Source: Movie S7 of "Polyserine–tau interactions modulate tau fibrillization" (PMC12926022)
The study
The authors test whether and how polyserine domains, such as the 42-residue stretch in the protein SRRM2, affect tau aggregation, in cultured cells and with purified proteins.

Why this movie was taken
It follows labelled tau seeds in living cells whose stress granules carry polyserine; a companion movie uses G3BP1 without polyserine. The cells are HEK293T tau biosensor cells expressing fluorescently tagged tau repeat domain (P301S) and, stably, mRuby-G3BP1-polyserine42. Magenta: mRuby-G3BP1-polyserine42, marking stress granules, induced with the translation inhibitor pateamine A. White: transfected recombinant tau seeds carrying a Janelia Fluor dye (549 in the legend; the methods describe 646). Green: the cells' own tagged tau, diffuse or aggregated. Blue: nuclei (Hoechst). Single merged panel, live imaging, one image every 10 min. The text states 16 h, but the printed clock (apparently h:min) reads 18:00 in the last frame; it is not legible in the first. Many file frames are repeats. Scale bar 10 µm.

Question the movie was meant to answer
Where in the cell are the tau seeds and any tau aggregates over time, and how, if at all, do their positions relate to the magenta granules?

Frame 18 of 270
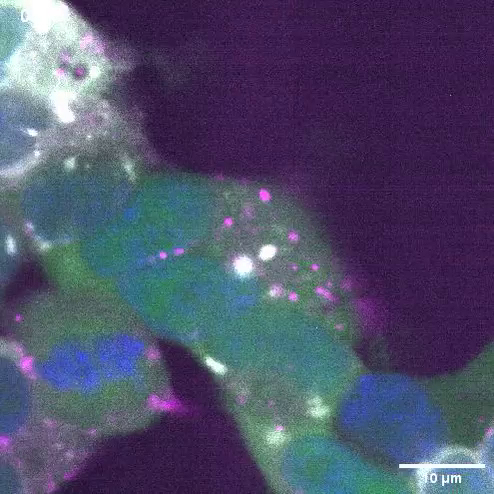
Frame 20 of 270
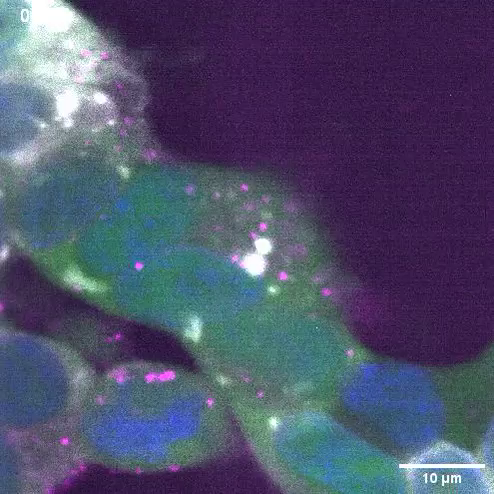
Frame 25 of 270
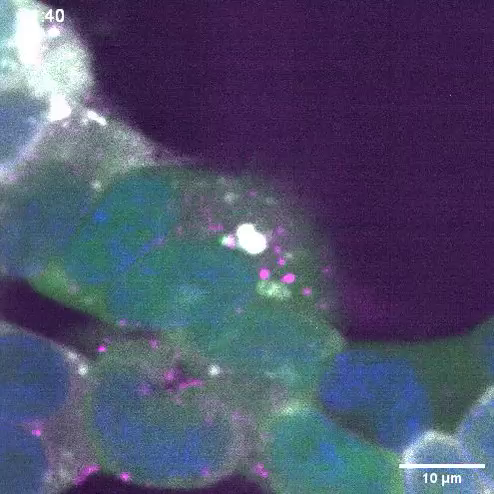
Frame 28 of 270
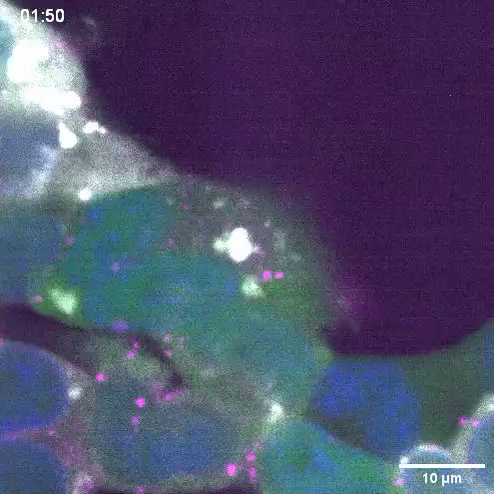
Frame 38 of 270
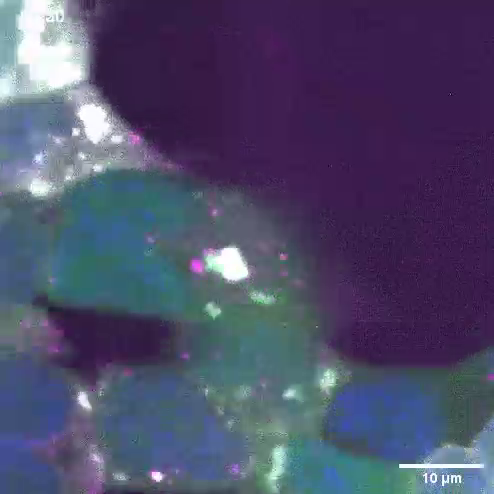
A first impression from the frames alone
The white aggregate core may contain G3BP1-polyserine as well as seed, since granules disappear as the core forms and enlarges. The frames show abundant granules in this cell at 00:30-01:40. Few remain by about 03:30, while the lower cells still show strong granule material along their outer edges. Meanwhile the white core assembles among the granules and its white area expands up to 06:30, with little visible arrival of free seed bodies late on. In an additive merge, saturated tau plus saturated mRuby also looks white, so white here need not mean seed alone. If the seed dye is JF549, its emission would also overlap mRuby. I infer that granule protein may have been absorbed into the core, leaving tau without polyserine in the rim. Ordinary granule dissolution, focal loss or more seed entering the plane would look the same.

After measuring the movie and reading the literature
White core is the granule; colours look swapped
In the one cell followed, the bright white core does contain the polyserine granule protein, as the paper's own split-channel figure shows, but the magenta dots that vanish around it are most likely the added tau seeds, because this movie's white and magenta appear exchanged relative to its legend.

The first reader saw magenta puncta fade around a growing white core and suspected that polyserine granule protein had entered it. The description is right for the one cell concerned. Magenta area falls from about 1,090 to 430 to 130 pixels between frames 10-18, 20-28 and 50-58, while a white body appears at frames 13-15. Two details already weaken absorption. Puncta fall in all four regions measured, and the white area enlarges mainly at 4:40-6:30, hours later.

The merge cannot show what the core contains, because four labels share three display channels and the core is saturated. Movie S2 has no seed dye, and there the aggregate in a polyserine-granule cell is white, while aggregates in an apparently mRuby-free neighbour stay green. In both non-polyserine movies, S1 and S8, magenta lies mainly beside the aggregate, with some overlap in S1.

The decisive evidence is Figure S2B, which separates the channels of this very cell. It also changes the reading of the movie. Across its four panels, 25 of 26 dots labelled tau seeds are magenta in the movie, and all 8 mRuby bodies outside the core are white. The core is saturated, so that contrast test says nothing about it, but its position is predicted independently: the mRuby body falls on the white core of frame 23. Movie S8, coloured like its figure, shows seeds early and granules later, as S7 does with colours exchanged. Some measurements are less clean: the dots also raise the white signal, dots were read by eye, and two panels match images ten minutes earlier than their printed time.

I conclude, at about 95%, that Movie S7 shows seeds in magenta and G3BP1-polyserine in white. This exchange was found in one of two seed-labelled movies opened and still needs the raw channels. The reader's title and the polyserine-poor rim are right in outcome. The mechanism, granules vanishing into a seed core, depended on the legend's colours and is not supported. Why the seed dots vanish is untested: an early core tint hints at uptake, but it is brief and some other bodies are tinted as strongly.

The source paper reports the main result (Fig 1B, Fig S2), and PMC9934293 had shown plain G3BP1 granules mostly independent of tau aggregates. The biology is not new. What remains is a caution: measuring S7 by its legend would exchange seeds and granules.

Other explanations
1. Reader's mechanism, magenta stress granules absorbed into a seed core: about 3%. For: magenta falls as the core assembles. Against: 25 of 26 figure seed dots are the magenta dots; dots fall in 4 of 4 regions; white expansion is hours later.
2. Legend right, figure mislabelled: about 3%. For: movie legend; no author note. Against: nucleus-sparing diffuse white in some cells, dots already there at 0:00, matching histories in S8.
3. White is pure seed: about 1%. Against: Fig S2B mRuby panels (3 of 3 after 0:00), S2 white aggregate, Fig 1B enrichment.
4. Fate of the seed dots, within the favoured reading. (a) Taken into the core: early core bodies have a magenta tint of +4 to +32 over local background (frames 15-25), while most other white bodies are -10 to +8, and a weak broad seed signal is shown at 10:30. Against: other bodies also reached +38 and +67, and the core tint is 2 or less by frames 28-33. (b) Dispersal, degradation, bleaching or focal loss: dots fall in all regions and sharpness drops. Not separable here; blur from adjacent dots and mRuby bleed-through could mimic (a).

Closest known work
PMC12926022 (source, opened): same cell, same result, mRuby-G3BP1-polyserine42 in the tau aggregate. Left over: the colour exchange in S7 (a labelling correction, not biology) and the unexplained loss of seed puncta.
PMC9934293 (opened, passages): polyserine assemblies are sites of tau aggregate growth; plain G3BP1 granules are mostly independent, with limited late or transient docking. Same principle; no G3BP1-polyserine fusion in the passages read.
PMC12422715, PMC12773705 (search summaries only, not opened): related polyserine-tau work.

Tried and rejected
- Reading mRuby from core colour alone: four labels share three display channels and the core is clipped.
- Mass balance of lost magenta against the core: timing and other regions do not fit.
- S2 granule area in the top cell falls (993 px at frame 246 to about 115-230 late) as white grows (67 to about 330 px), which looks like absorption; not used, because tau filling a granule turns magenta white by itself, and the neighbour keeps 1250-2000 px.
- Core tint as proof of seed uptake: brief, and matched or exceeded by some other bodies.
- Nearest-spot distance alone as proof of the exchange: faint white spots are often close too, so local contrast at all four times was tested instead.

